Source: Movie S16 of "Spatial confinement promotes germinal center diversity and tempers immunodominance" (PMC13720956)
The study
The authors use mice lacking parts of the Gα13 signalling pathway, including its downstream effector Arhgef1, to ask what spatial confinement of GC B cells does in lymph nodes of immunized mice.

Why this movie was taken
It allows reporter-positive cells to be compared with naïve lymphocytes in the same tissue. Explanted popliteal lymph node from an Arhgef1−/− Aicda-CreERT2 Confetti mouse, day 13 after immunization; tamoxifen on day 10 switched on the multicolour reporter, and dye-labelled (CellTracker Deep Red) naïve lymphocytes were transferred on day 12. Two-photon imaging of a 60 µm stack every 35 s for about 117 min. RFP is red, YFP green, GFP cyan, CFP blue; second harmonic signal is also blue. Macrophages are autofluorescent in several channels. The same stack is shown twice: left without, right with the transferred naïve lymphocytes in gray. No tracks are drawn. Scale bar 50 µm; clock in min:sec.

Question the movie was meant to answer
How do Confetti-positive cells outside the GCs compare with transferred naïve lymphocytes in size and shape?

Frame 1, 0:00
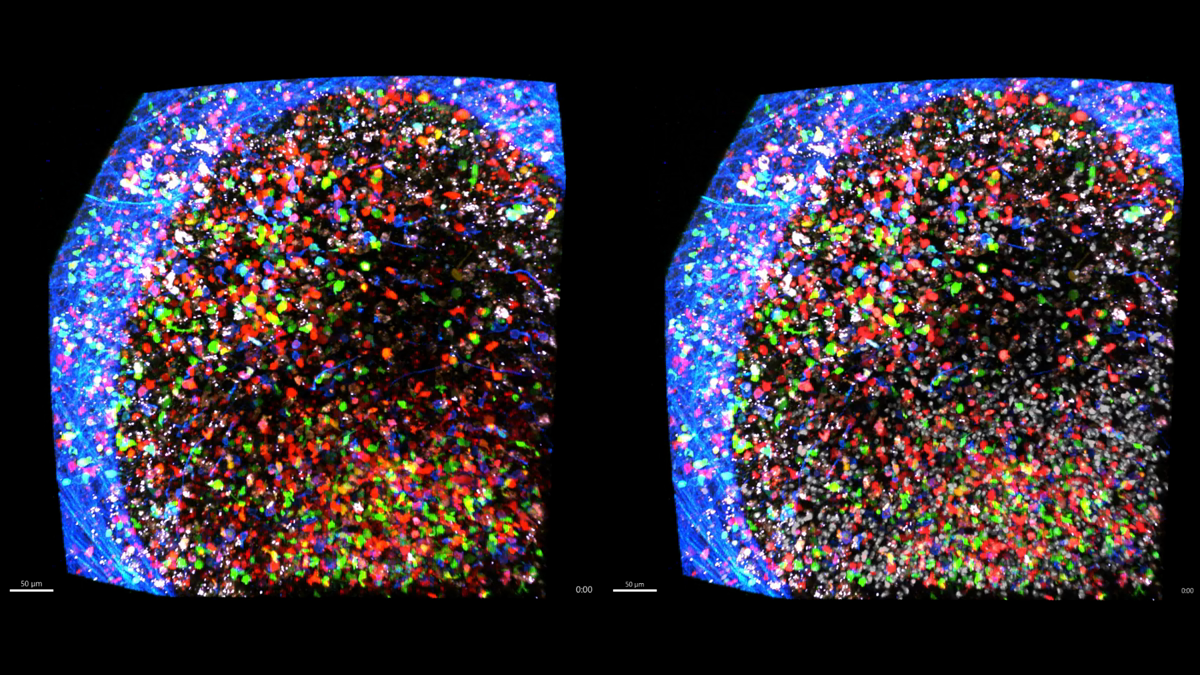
This lymph node normally keeps its germinal centers (GCs) compact inside B cell follicles. From other work, S1PR2 signals through Gα13 and Arhgef1 to activate RhoA, restraining migration and holding GC B cells near the follicle center. Here Arhgef1 is missing. Tamoxifen marked cells expressing AID (Aicda) on day 10, and their descendants inherit the Confetti colour, so the reporter records GC history rather than current GC identity. Naïve lymphocytes transferred a day ago provide a resting-cell yardstick in the same tissue.

At the start, Confetti-positive cells are already widely dispersed. They crowd most densely in one deep area, probably a GC, but many also occupy the tissue up to the collagen-rich capsule, seen by second harmonic signal; those overlying its fibres may lie beneath it in the projected stack. Naïve cells are most abundant around the dense cluster, probably marking follicle, and sparser near the capsule. In the close-up, many Confetti cells outside the cluster look clearly larger than the small, roundish naïve cells, and some are elongated or bear protrusions. This fits activated, blast-like cells, either escaped GC B cells or plasmablasts, which the reporter cannot separate. Very bright multichannel bodies are probably macrophages. One frame cannot show whether any of these cells is migrating.

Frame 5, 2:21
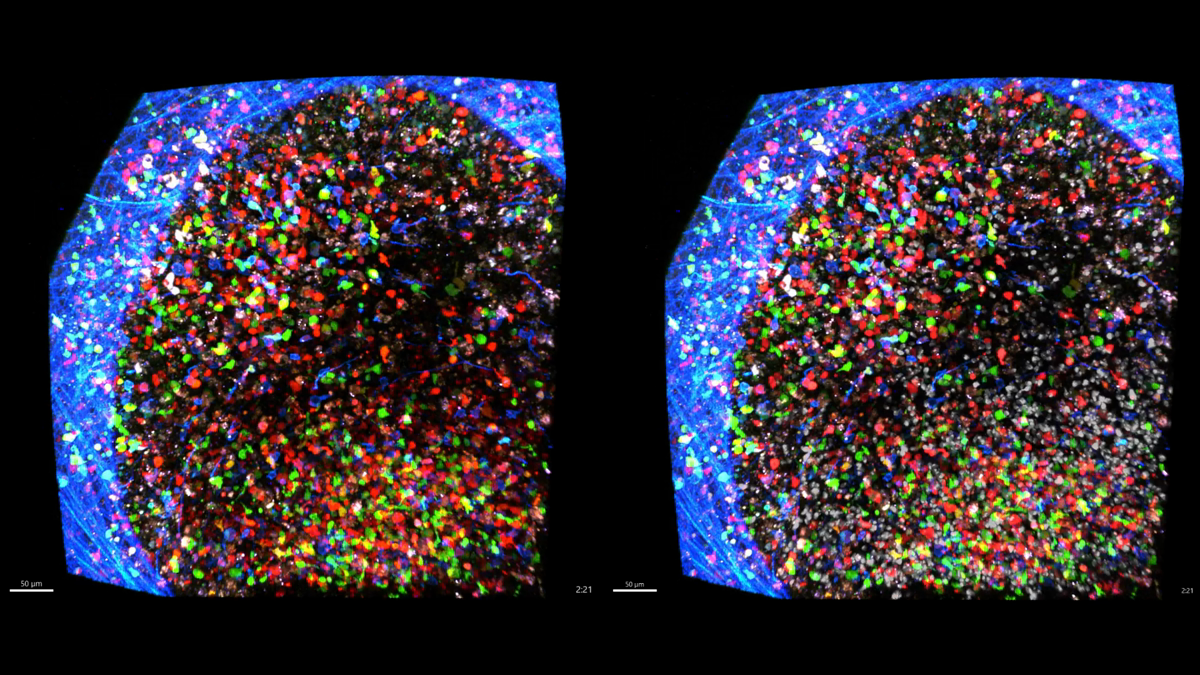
Some Confetti-positive cells outside the dense cluster are already migrating, while others remodel in place. In the sparsely populated tissue, one very bright YFP-positive cell steps steadily in one direction, covering about 13 µm since the start (5–6 µm/min). That is within the roughly 5–10 µm/min at which lymphocytes crawl in other lymph node studies. A few large cells beside the cluster hold nearly the same position while their outlines change, and some keep a thin tail or process. These are probably cytoskeletal protrusions or a trailing uropod, although at 35 s sampling in this crowd most neighbours cannot be matched reliably.

Naïve cells still look smaller and more compact than these Confetti cells, supporting the activated-blast reading. Many bright autofluorescent puncta fade at their original positions to little more than half their brightness, while the capsule's fibres stay in place and equally bright. Photobleaching explains that better than a shift of the explant or macrophage loss. The cluster and the scattered population otherwise persist.

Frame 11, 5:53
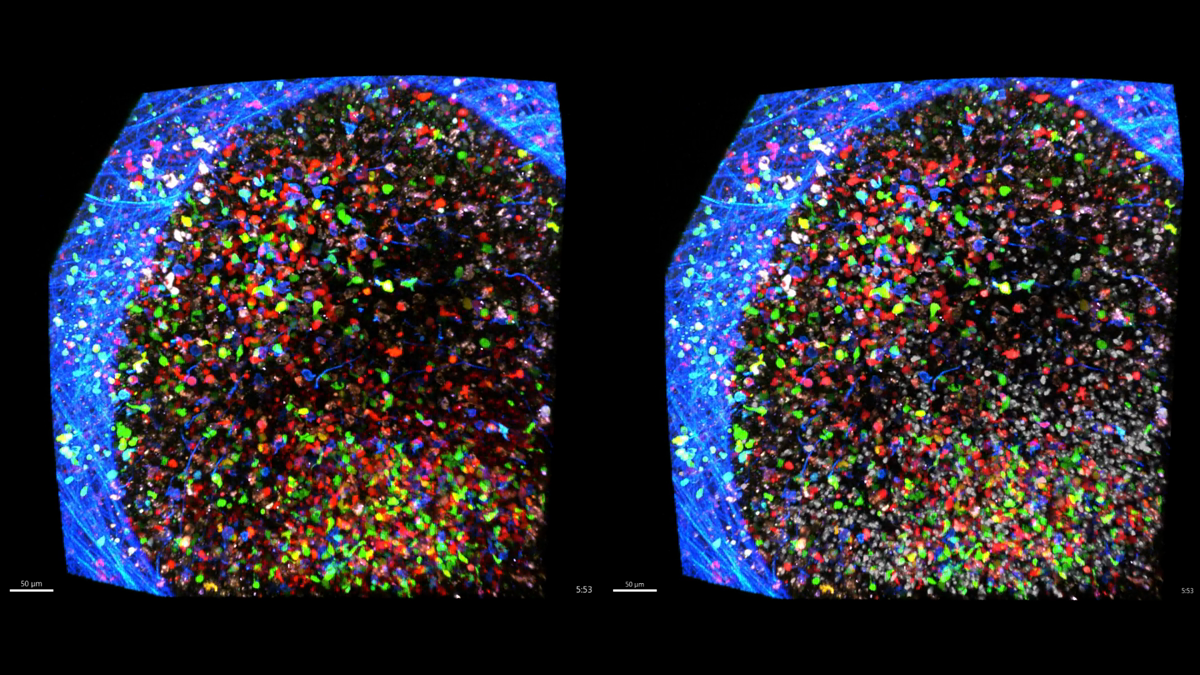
Some Confetti-positive cells outside the dense cluster keep migrating, while others remodel in place. In the sparse tissue, the very bright YFP-positive cell advances in small, same-direction steps in nearly every frame. It covers about 19 µm in 3.5 min (5–6 µm/min), an ordinary pace for a lymphocyte. If its brightness is partly autofluorescence, it could still be a macrophage, though that pace makes this less likely. By the end, an irregular, multi-pronged cell lies just ahead of it, and nothing shows whether they interact. Nearby, a large YFP-positive cell and a large RFP-positive cell barely move but change outline, so protrusion does not guarantee travel here. Adhesion or crowding may hold them, but that is a guess.

The long, branched processes keep their position and form, so at least some of the thin tails I called possible uropods are more likely stroma, dendritic-shaped cells or matrix fibres.

Naïve cells remain smaller and more compact. RFP-positive cells dim across the whole tissue, including the cluster, while YFP-positive cells do not. This is probably RFP bleaching rather than trafficking.

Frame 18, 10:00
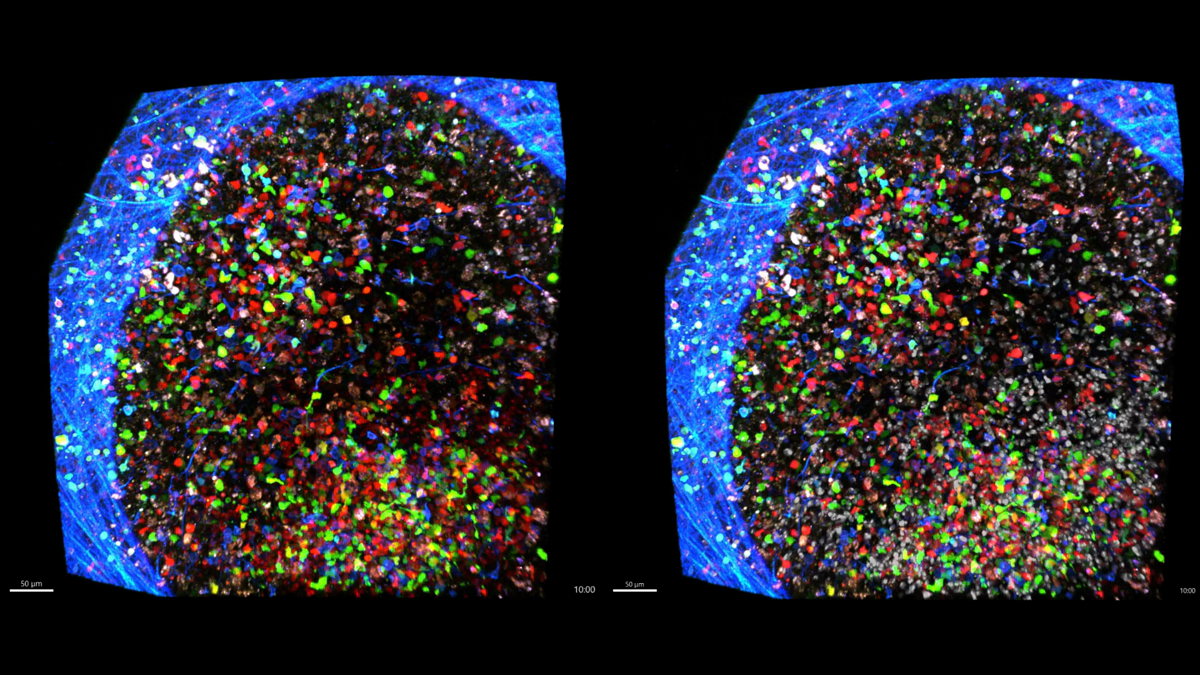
Confetti-positive cells outside the dense cluster keep changing shape and also move through depth. The bright YFP-positive cell from the last note changes course slightly, becoming a rounded body with a thin tail behind it. That polarised shape suggests an amoeboid lymphocyte with a uropod and makes my macrophage alternative less likely. After about 8:14 it narrows and dims over a minute or two, leaving only a faint trace, probably because it exits the imaged volume; I see no fragmentation to suggest death. Its multi-pronged neighbour thins over the same period, with no sign of a lasting contact.

Elsewhere, a compact bright cell appears from about 8:49, probably from another depth. Another seems to travel roughly 20 µm to the end of a long curved process, stretching as it arrives; whether it uses that process as a track is a guess.

Among the naïve cells, a large lobed Confetti-positive body, perhaps two overlapping cells, spans several naïve-cell diameters. Its compact neighbours remain small and roundish, reinforcing the activated-blast reading.

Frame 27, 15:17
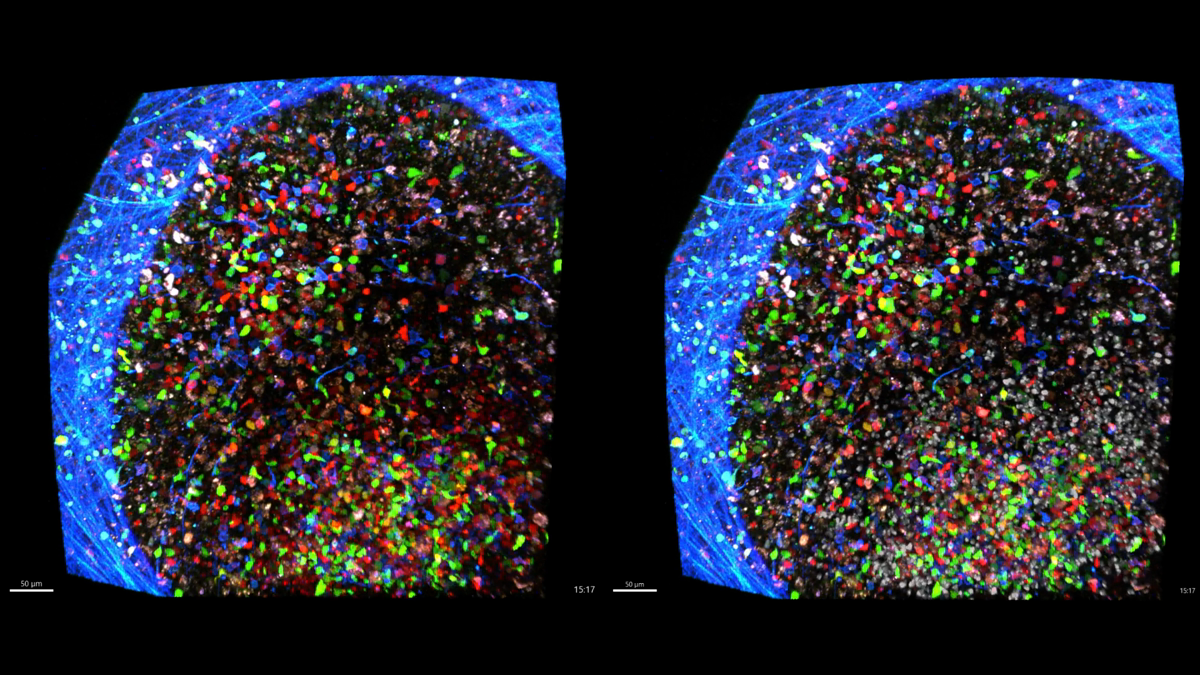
Confetti-positive cells outside the dense cluster alternate between travel and local reshaping, as amoeboid lymphocytes do. A bright YFP-positive cell becomes visible among the naïve cells by 11:45 and advances toward the cluster, covering roughly 20 µm in 3.5 min (5–6 µm/min) while switching between stretched and compact shapes. A large RFP-positive cell nearby creeps more slowly.

The cell that reached the curved process now stalls beside it, losing its tail for a spindle shape before dimming, which gives no further support for the track idea. Farther out, a YFP-positive cell stretched to about 30 µm presses against a rounded YFP-positive one. Its far end then draws in over about 2 min, leaving a compact body side by side with its neighbour, the two still distinguishable at 15:17. It stays bright throughout, so this looks like true rear or front retraction rather than loss in depth, and contact rather than fusion.

The naïve cells stay small and compact. Long processes stand out more as RFP and autofluorescence fade around them, while the compact cell from 8:49 dims nearly in place.

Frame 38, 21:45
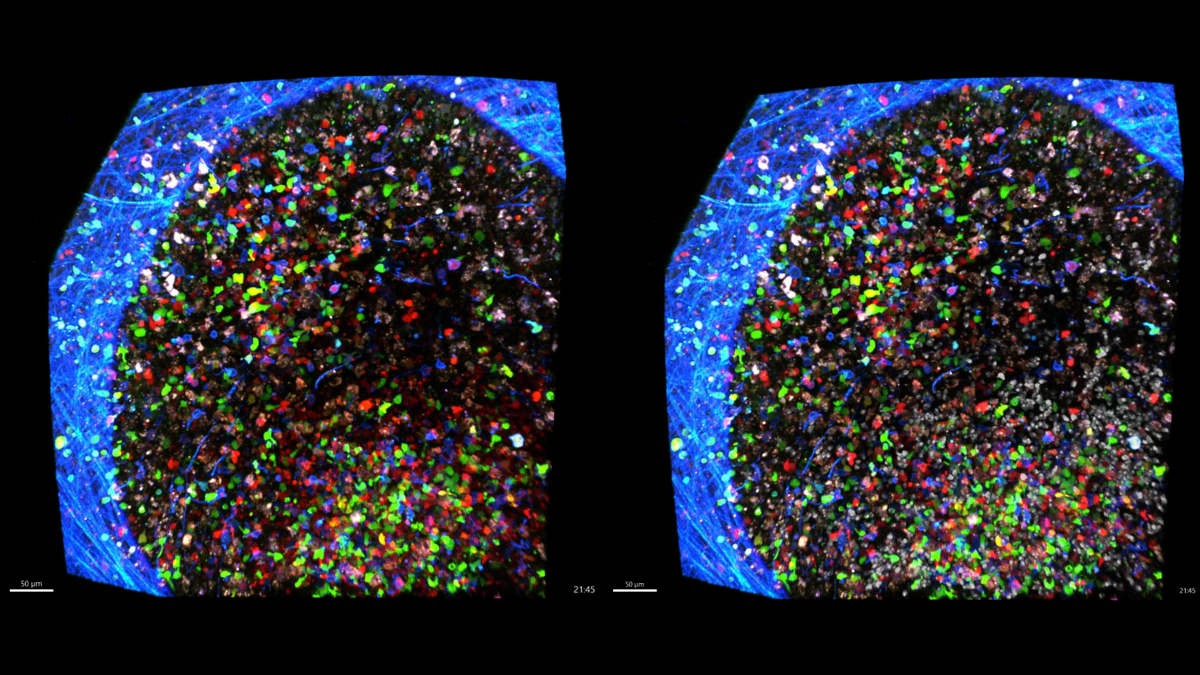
Confetti-positive cells outside the dense cluster keep switching between migrating and pausing. The YFP-positive cell that had been heading toward the cluster slows among the naïve cells, shifting only about 5–10 µm by about 19:24, after which I cannot identify it confidently. Its large RFP-positive neighbour stays put but changes outline. Meanwhile, a bright GFP-channel cell at the edge of the sparse tissue shows clear front–rear polarity: a rounded body leads and a thin tail follows, together over 20 µm long, as it advances nearly 20 µm toward the cluster side (about 3 µm/min). A CFP-positive cell goes the other way, roughly 15–20 µm away from the cluster (about 3 µm/min), with a thin process behind it by 20:34. Pausing cells therefore sit in the same tissue as movers, which argues against a general arrest from failing explant health.

A large round cell nearby brightens and shows an RFP-rich centre and CFP rim. Confetti CFP is membrane-targeted, and both signals stay together as the cell shifts and turns angular, so two reporter alleles in one cell are likelier than overlap. It is nearly twice as wide as nearby naïve cells, which remain small and compact, again fitting an activated blast.

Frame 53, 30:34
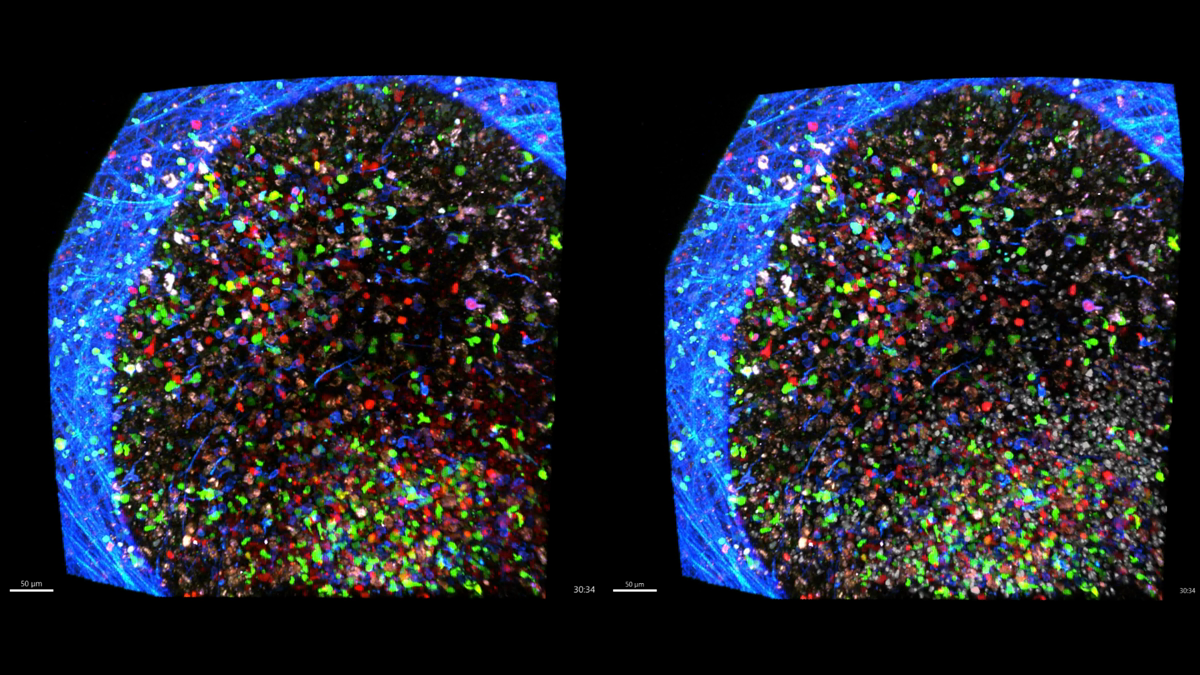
Confetti-positive cells outside the dense cluster still mix migration with local reshaping. A large, pale, multichannel-bright cell moves steadily through the naïve cells, covering roughly 30 µm by 27:37 (about 5 µm/min), and leaves the imaged field soon after. Surrounding tissue does not shift with it, so this is active travel rather than drift. Such brightness need not mark a stationary macrophage: this could be a reporter-bright lymphoid blast, although a motile phagocyte remains possible.

By contrast, a large RFP-positive cell at the cluster's edge barely moves and changes from an irregular to a smooth, round outline by about 25:52, then holds it. It may have withdrawn its protrusions while pausing; rounding for mitosis is possible, but no division follows here. Farther out, a YFP-positive cell appears forked at 27:37, and a cell with RFP and CFP signal shifts about 15 µm away from a stationary autofluorescent body.

The naïve cells remain smaller and more uniformly compact, so the size and shape contrast persists.

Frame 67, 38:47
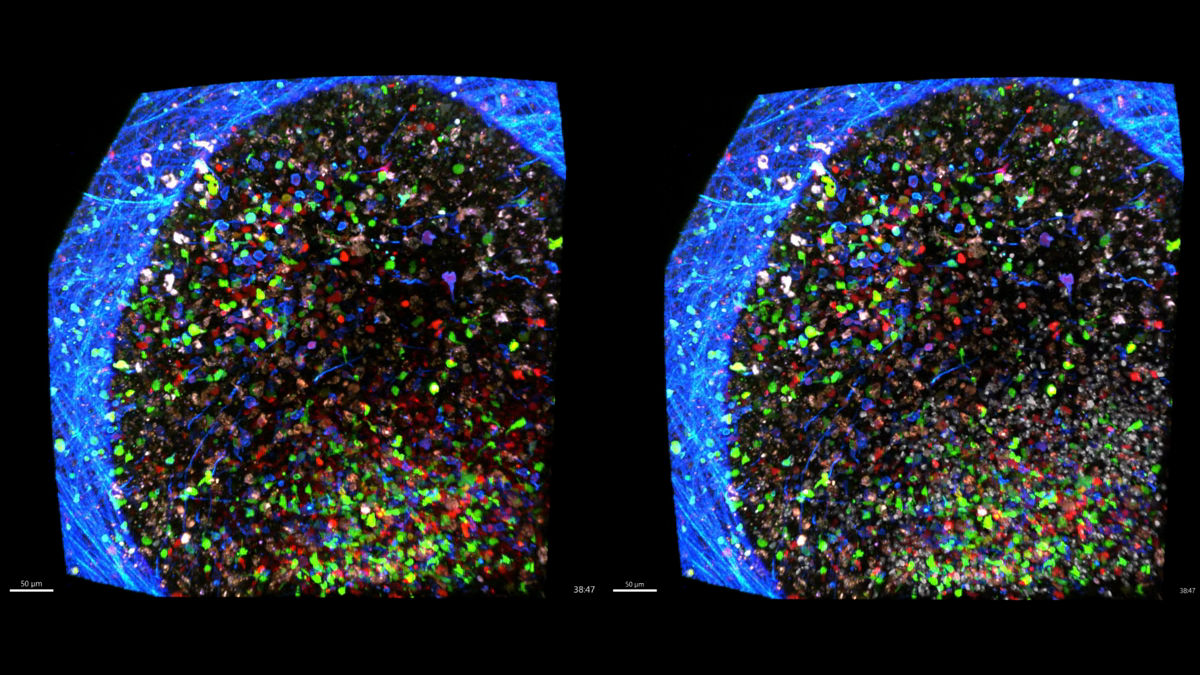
Confetti-positive cells outside the dense cluster show strong front–rear polarity as they crawl. From about 33:30, a large cell with RFP and CFP signal travels roughly 30 µm away from the cluster (about 6 µm/min). It ends with a broad, two-lobed front and a long tail trailing behind, as expected of an amoeboid lymphocyte pulling a uropod. Farther out, a pale multichannel-bright cell stretches into a club roughly 30–40 µm long by 34:40, then looks much shorter by 37:37, through either rear retraction or movement out of depth. RhoA normally drives rear contraction, so losing Arhgef1 could favour long tails, but that is a guess without a control here.

Toward the capsule, several large, rounded cells outlined by membrane-targeted CFP become visible, probably as fading RFP unmasks them and the tissue drifts slightly in depth. They show that not all Confetti-positive cells there are elongated. Naïve cells remain smaller and compact, with tails like these not seen.

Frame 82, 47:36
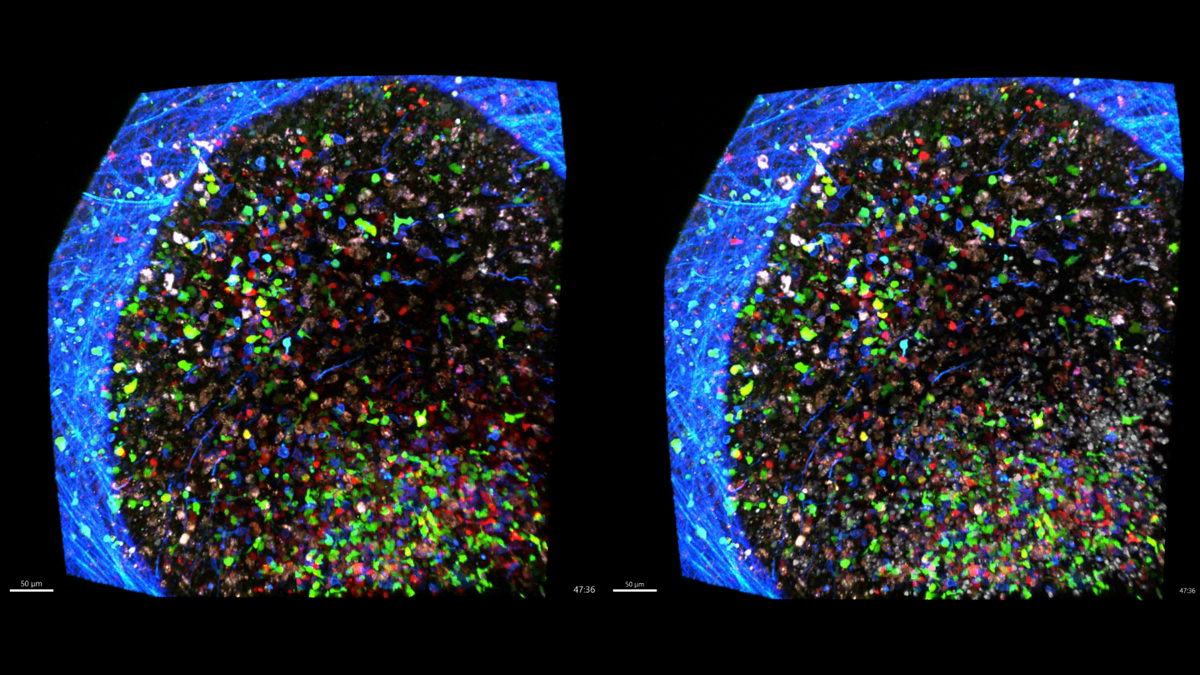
Confetti-positive cells outside the dense cluster crawl in opposing directions, so their displacement is active travel rather than a common shift of the explant. A bright YFP-positive cell at the edge of the naïve-cell zone moves toward the cluster. It covers roughly 35–40 µm, about 4 µm/min, most of it after 39:58. It goes from rounded to a stretched club by 43:29, shortens to a teardrop by 45:50, then becomes multi-pronged. These changes fit front extension and rear retraction, so rear contraction is probably not abolished without Arhgef1.

The RFP- and CFP-positive cell with the long tail keeps going, moving 35–40 µm farther from the cluster at a slightly slower 4 µm/min and losing its broad two-lobed front. A GFP-positive cell, distinct by 44:40, also moves away from the cluster, with a tail trailing toward it by 47:36.

The naïve cells beside the YFP-positive mover remain much smaller and compact, making the size and shape contrast clear within one neighbourhood. Toward the capsule, fewer rounded CFP-outlined cells remain visible, probably through depth drift or migration.

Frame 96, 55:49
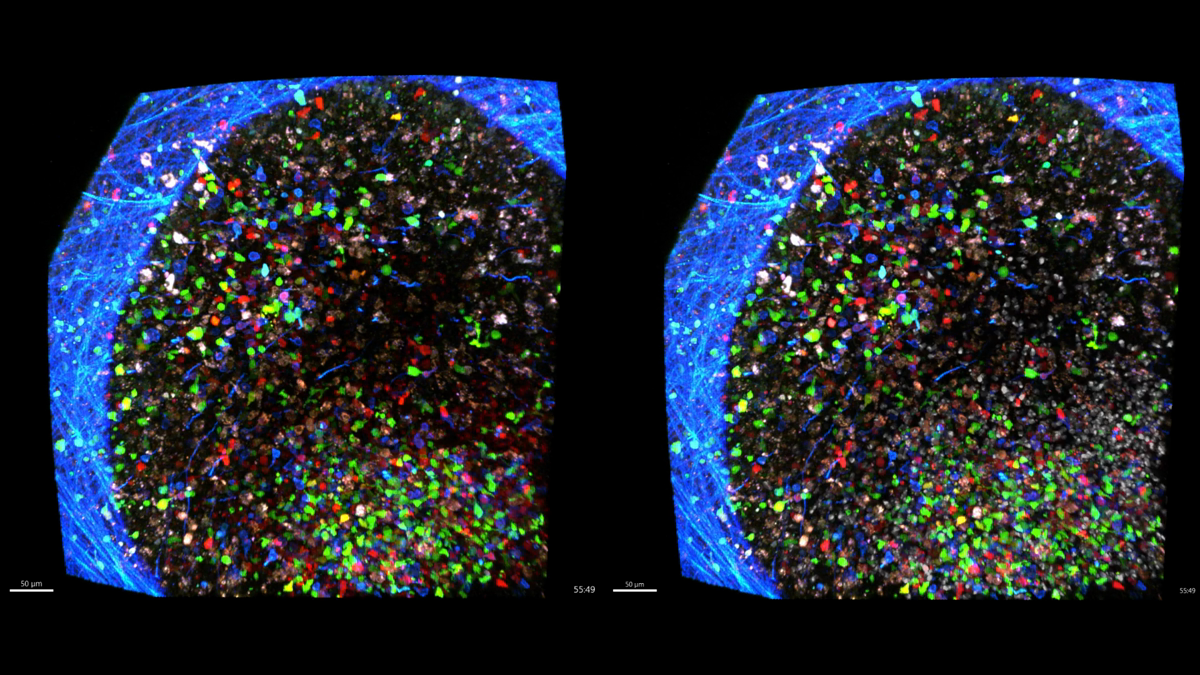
Confetti-positive cells outside the dense cluster keep crawling, and some now converge. The GFP-positive cell from the last note continues away from the cluster for roughly 30 µm (about 4 µm/min), with its tail behind, until it abuts a YFP-positive cell. That neighbour has turned lobed by about 51:43, and by 54:39 small YFP puncta lie beside it. It may be shedding membrane or starting to fragment; I cannot tell which, and the lobing precedes the contact.

Nearer the naïve-cell zone, a bright green rounded cell travels roughly 20–25 µm after 51:43 (5–6 µm/min), with a stretched RFP- and CFP-positive cell close behind it. They may be sharing a path, but chance alignment is possible. The multi-pronged YFP-positive cell stays put, becomes more compact by 52:53, and is no longer distinct by 54:39, through exit in depth or displacement.

Naïve cells alongside these movers remain smaller and compact.

